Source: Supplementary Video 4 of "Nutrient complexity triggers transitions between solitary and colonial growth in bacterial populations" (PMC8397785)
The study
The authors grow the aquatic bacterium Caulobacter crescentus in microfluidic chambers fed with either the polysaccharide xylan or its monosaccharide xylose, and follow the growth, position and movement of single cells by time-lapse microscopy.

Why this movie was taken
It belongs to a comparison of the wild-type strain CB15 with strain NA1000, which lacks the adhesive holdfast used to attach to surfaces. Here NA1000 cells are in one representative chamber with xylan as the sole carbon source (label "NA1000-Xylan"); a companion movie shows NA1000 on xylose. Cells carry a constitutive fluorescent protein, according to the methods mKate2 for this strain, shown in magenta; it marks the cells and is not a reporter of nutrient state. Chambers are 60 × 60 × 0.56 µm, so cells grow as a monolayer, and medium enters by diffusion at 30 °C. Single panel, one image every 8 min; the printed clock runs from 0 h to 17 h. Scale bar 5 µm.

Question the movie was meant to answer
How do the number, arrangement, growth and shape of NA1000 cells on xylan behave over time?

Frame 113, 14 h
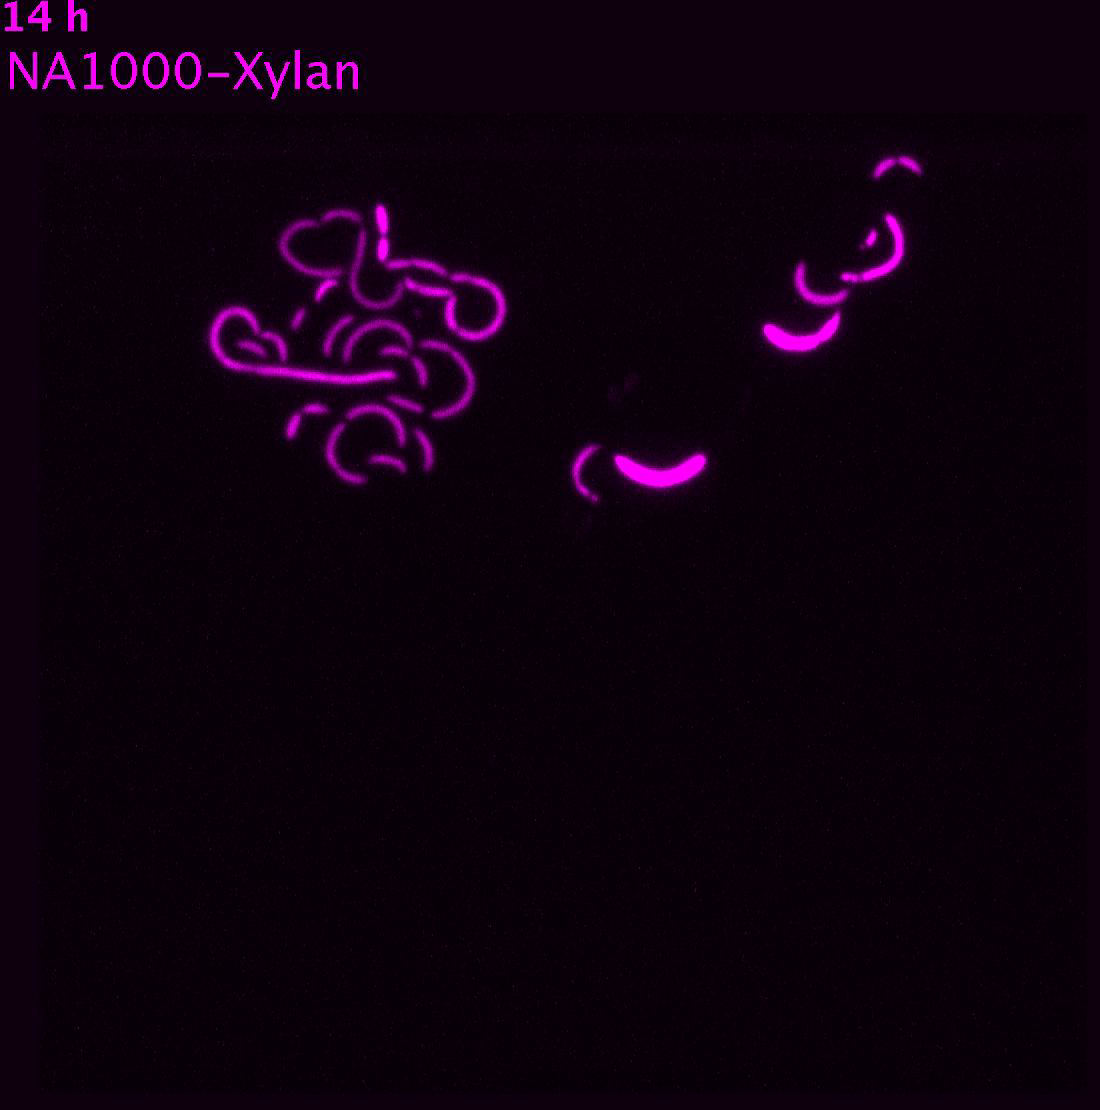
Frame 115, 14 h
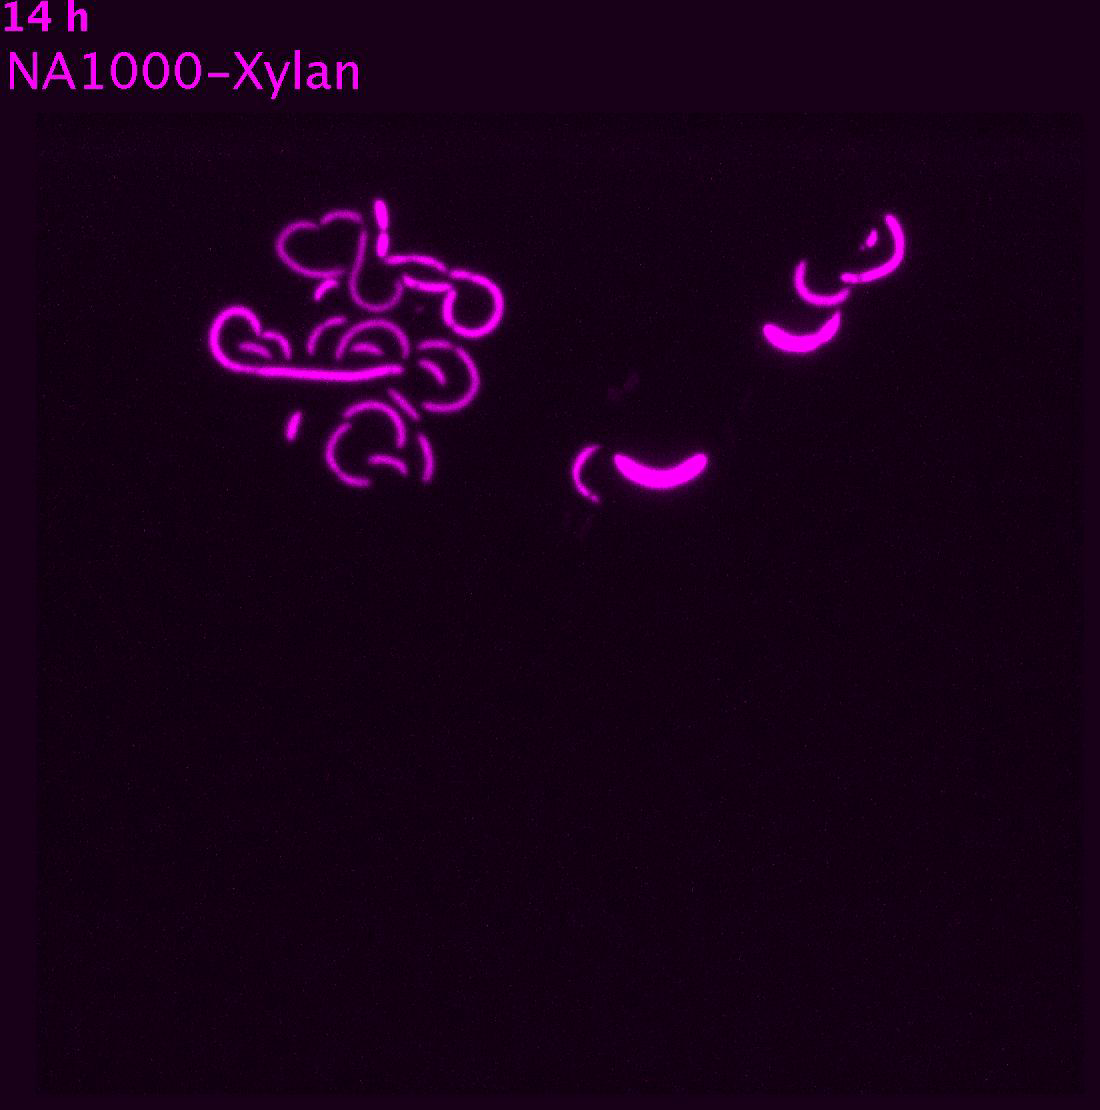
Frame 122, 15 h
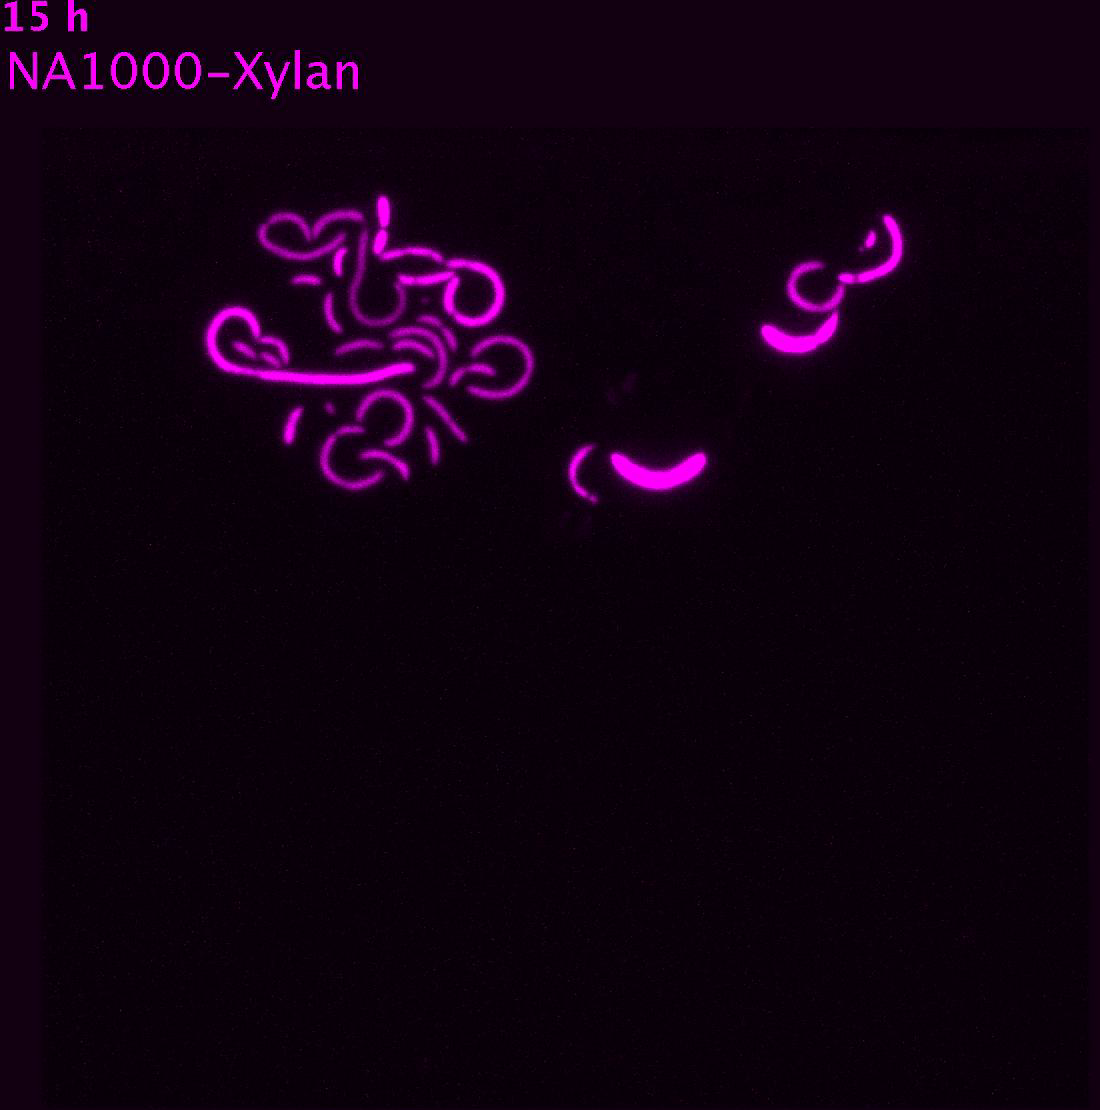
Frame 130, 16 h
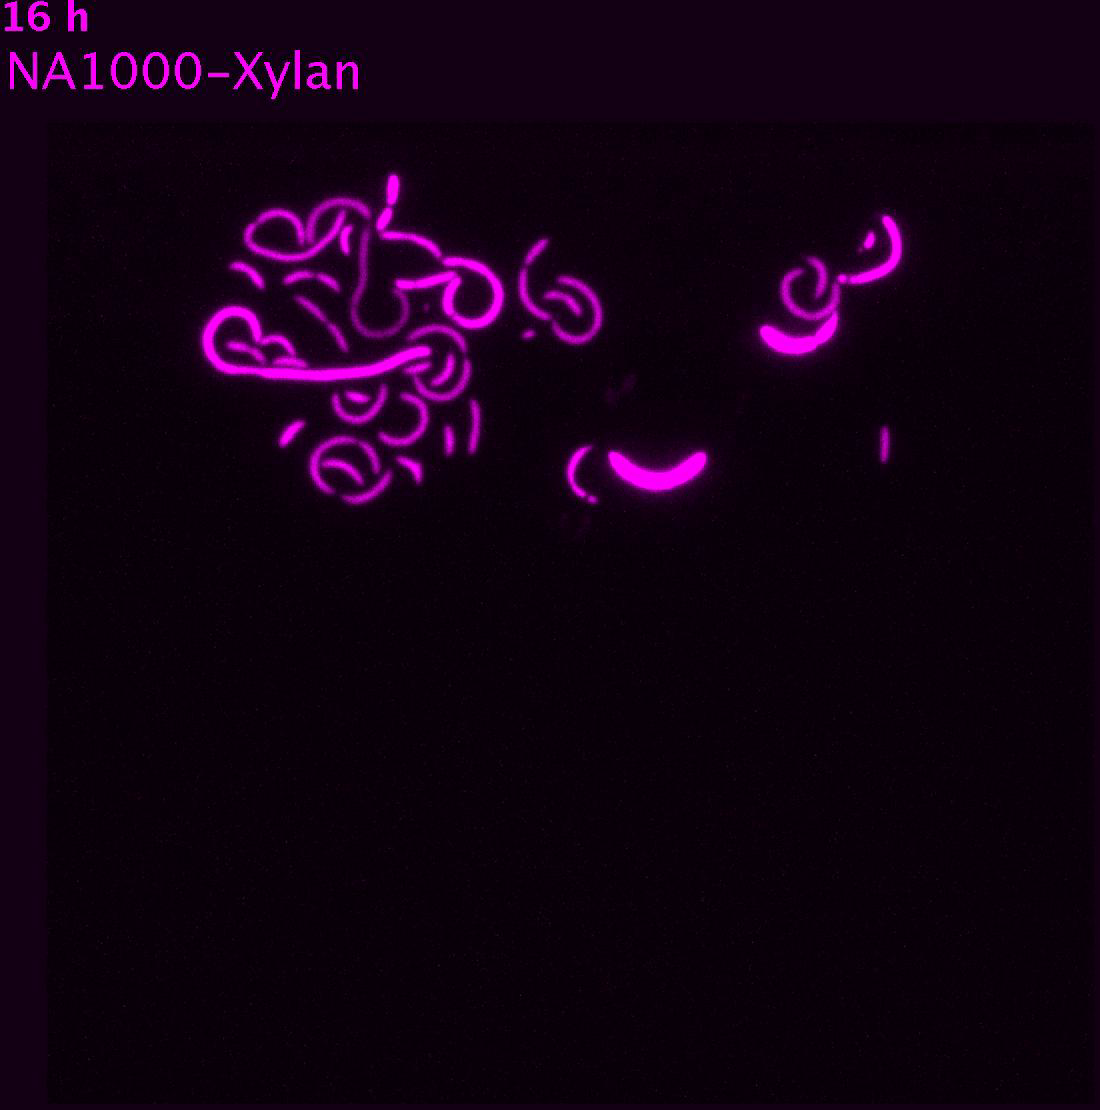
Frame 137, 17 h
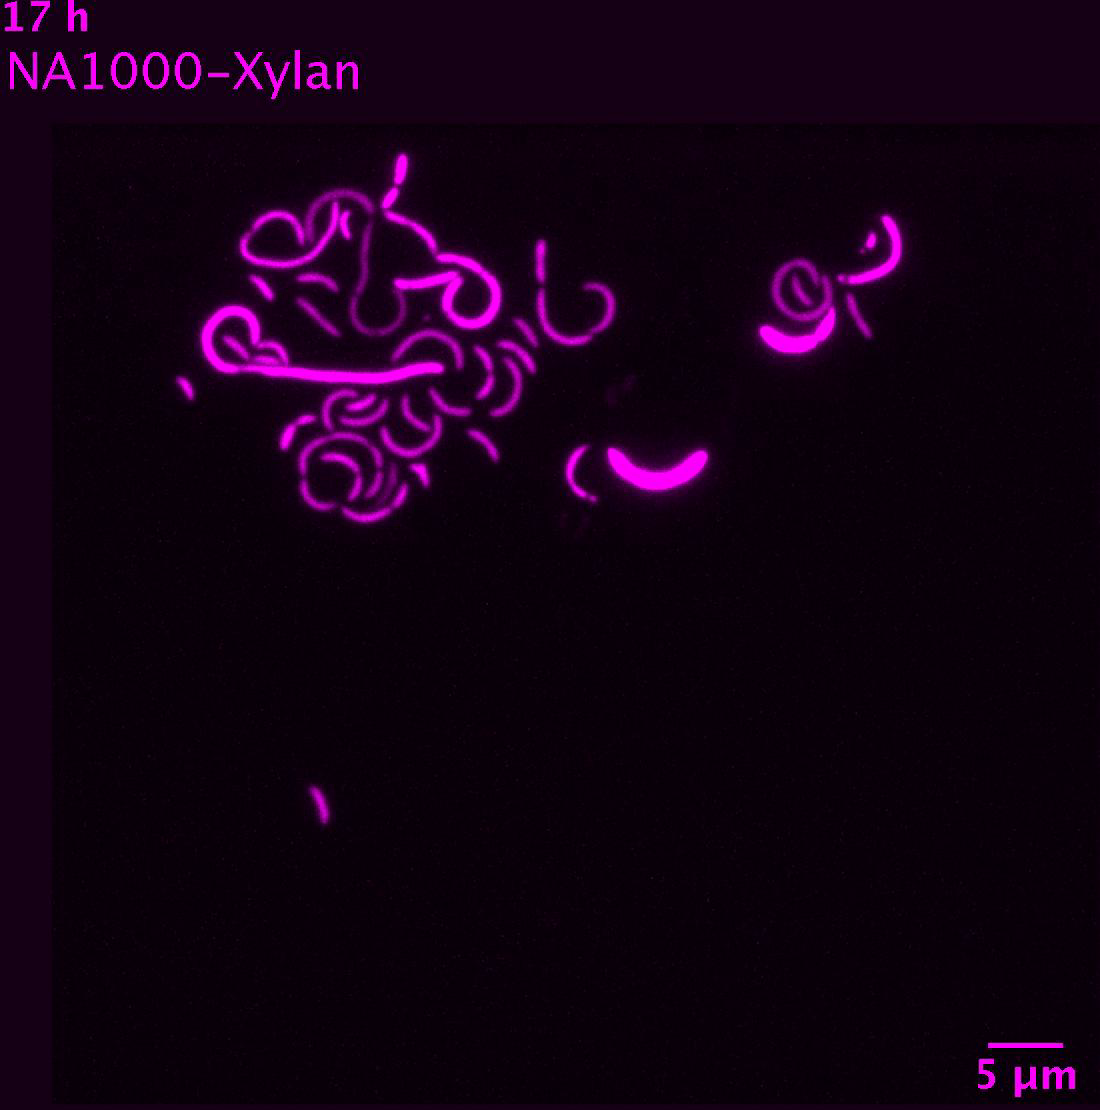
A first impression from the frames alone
Some slender filaments become bright and thick while touching neighbours dim, as if entering the state of the thick crescents. Seen: around 12-13 h these cells resemble their neighbours in width and mKate2 signal. By 15-17 h the left filament, right loop and top rod are clearly brighter and broader, while the central filament and inner arcs dim. Opposite changes in adjacent cells rule out a whole-image focus or exposure shift. The left filament shed short cells from its end earlier, but shows no clear division along its straight shaft late on. Known: a constitutive stable protein builds up when growth dilution slows. Inference: cells switch individually from dividing and slender to wide and division-arrested, so the two thick crescents may be early cases of a general transition rather than isolated damaged cells. Brightness could then act as an unintended record of growth or volume history. The left filament still lengthens, so growth arrest alone does not explain it.

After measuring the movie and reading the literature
Some tangled filaments brighten while a neighbour dims
In one tangle of Caulobacter cells fed xylan, five of seven traced cells, from two filaments, became brighter over about four hours and most also slightly wider, while a touching, faster-lengthening filament dimmed; why they differ is not settled, and slower growth alone does not explain it.

What is seen is a divergence in brightness inside one tangle of NA1000 cells on xylan. Ten cells were traced along their axes from about frame 106 to 137. Signal per length rose by 21-42% in 5 of 10, stayed flat in 3 and fell in 2, including the S-shaped filament that touches the bright ones (-31%). An isolated thin crescent served as control and changed by 6%. The black level jumps at frames 114-115, but opposite changes in touching cells cannot come from a global shift.

Several details of the first account fail. The left filament is two cells, separated by a dip present from frames 99-104. The widening is small: about 0.6 to 0.7 um in 4 of the 5 brightening cells, beyond the 0.03 um that clipping adds, and almost nothing in the fifth. Over 90% of the left filament is saturated after frame 116, which makes it look thicker than it is. The top rod brightened earlier and then stayed flat. The five brightening cells descend from only two filaments, so individual switching is not shown.

My first explanation, dilution of a stable label by elongation, was tested and is insufficient. Across ten cells, elongation and brightness change are unrelated (rho -0.10), and among the eight slower cells faster growth goes with more brightening (rho 0.74, p 0.04, not independent). The two fastest cells do dim, but the three that barely grow do not brighten. The shaft brightens while growing from 8.4 to 13.7 um. Cells must therefore differ in label synthesis as well as in dilution and width. Gene copy number could cause this, as in engineered Caulobacter and E. coli filaments, but there is no DNA label here.

A common state with the thick crescents is untested. At a fixed threshold one crescent was as wide at frames 62-70 as the shaft is at the end, yet 0 of 5 bright cells became a crescent and width levelled off. The shaft shows no new dip while S forms one; this is one cell against one, not proof of division arrest.

The paper reports slow growth, morphological defects and excluded deformed cells, not brightness. The image of Supplementary Figure 8 could not be opened. The xylose companion is too saturated to test and the CB15 movie shows nothing alike. This remains a modest, single-chamber case of uneven label synthesis and dilution. Unsaturated images, phase contrast and a DNA stain are needed to find the cause.

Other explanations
(1) Cells switching individually into a wide, bright, division-arrested state, with the thick crescents as early cases. For: shaft gains 5 um with no new dip, whereas S forms one at 6.2 um by frames 130-137; the lower crescent at frames 62-70 was 0.82 um wide at a fixed threshold, as is the shaft at 130-137, before reaching 1.50 um (this width depends on brightness). Against: 'individually' fails, since the 5 brightening cells come from two filaments (shaft with hook; loop with both bridges), visible as continuous chains before frame 106; widths level near 0.7 um in shaft and hook; 0 of 5 became a crescent; one of 5 did not widen; no switch seen. Division arrest demonstrated in none; absence of a new dip checked in the shaft only. About 0.1. (2) Differences in gene copies or chromosome number set synthesis: fits shaft versus S and lineage clustering; no DNA label, untested. About 0.2, overlaps the best account. (3) Local focus or height: opposite, hours-long changes in touching cells in a 0.56 um chamber make it unlikely, but no phase or z data exclude it. About 0.1. (4) Display scaling alone: adds to the step at 114-116 but cannot give -31% in S with +6% in the control. About 0.03.

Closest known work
Nearest opened: PMC11666246 (passages): filaments with one or many chromosomes diverge in growth and synthesis, shown in E. coli with Caulobacter support; width stays largely constant. Same: filaments diverging in synthesis; differs: engineered arrest. PMC5524720 (opened, passages): stable GFP in B. subtilis set by synthesis minus dilution, lower at faster growth; my 8 slower cells do not follow that trend. PMC6703425 (opened, passages): NA1000 makes growing, undivided filaments under combined phosphate, pH and ammonium stress; those are narrower, these widen slightly. PMC10723716 (opened, passages): filaments under phosphate starvation; for carbon starvation it reports cell-cycle arrest. PMC3847955: abstract only. Left as new: only the descriptive divergence between touching NA1000 filaments on xylan.

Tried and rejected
Whole-image exposure or black-level change (control cell +6% while S -31%). Clipping as the only cause of widening. One undivided left filament (dip). Dilution as main cause (rho -0.10 in 10 cells, +0.74 in the slower 8). Widening as the only cause (upper bridge). Individual switching (two filaments account for all 5). First fixed windows missed both crescents. Hand-set endpoints give an estimated length error of 0.3-0.5 um, so rates below about 0.03/h are not separable in short cells. Merged threshold width at frame 55 ignored.

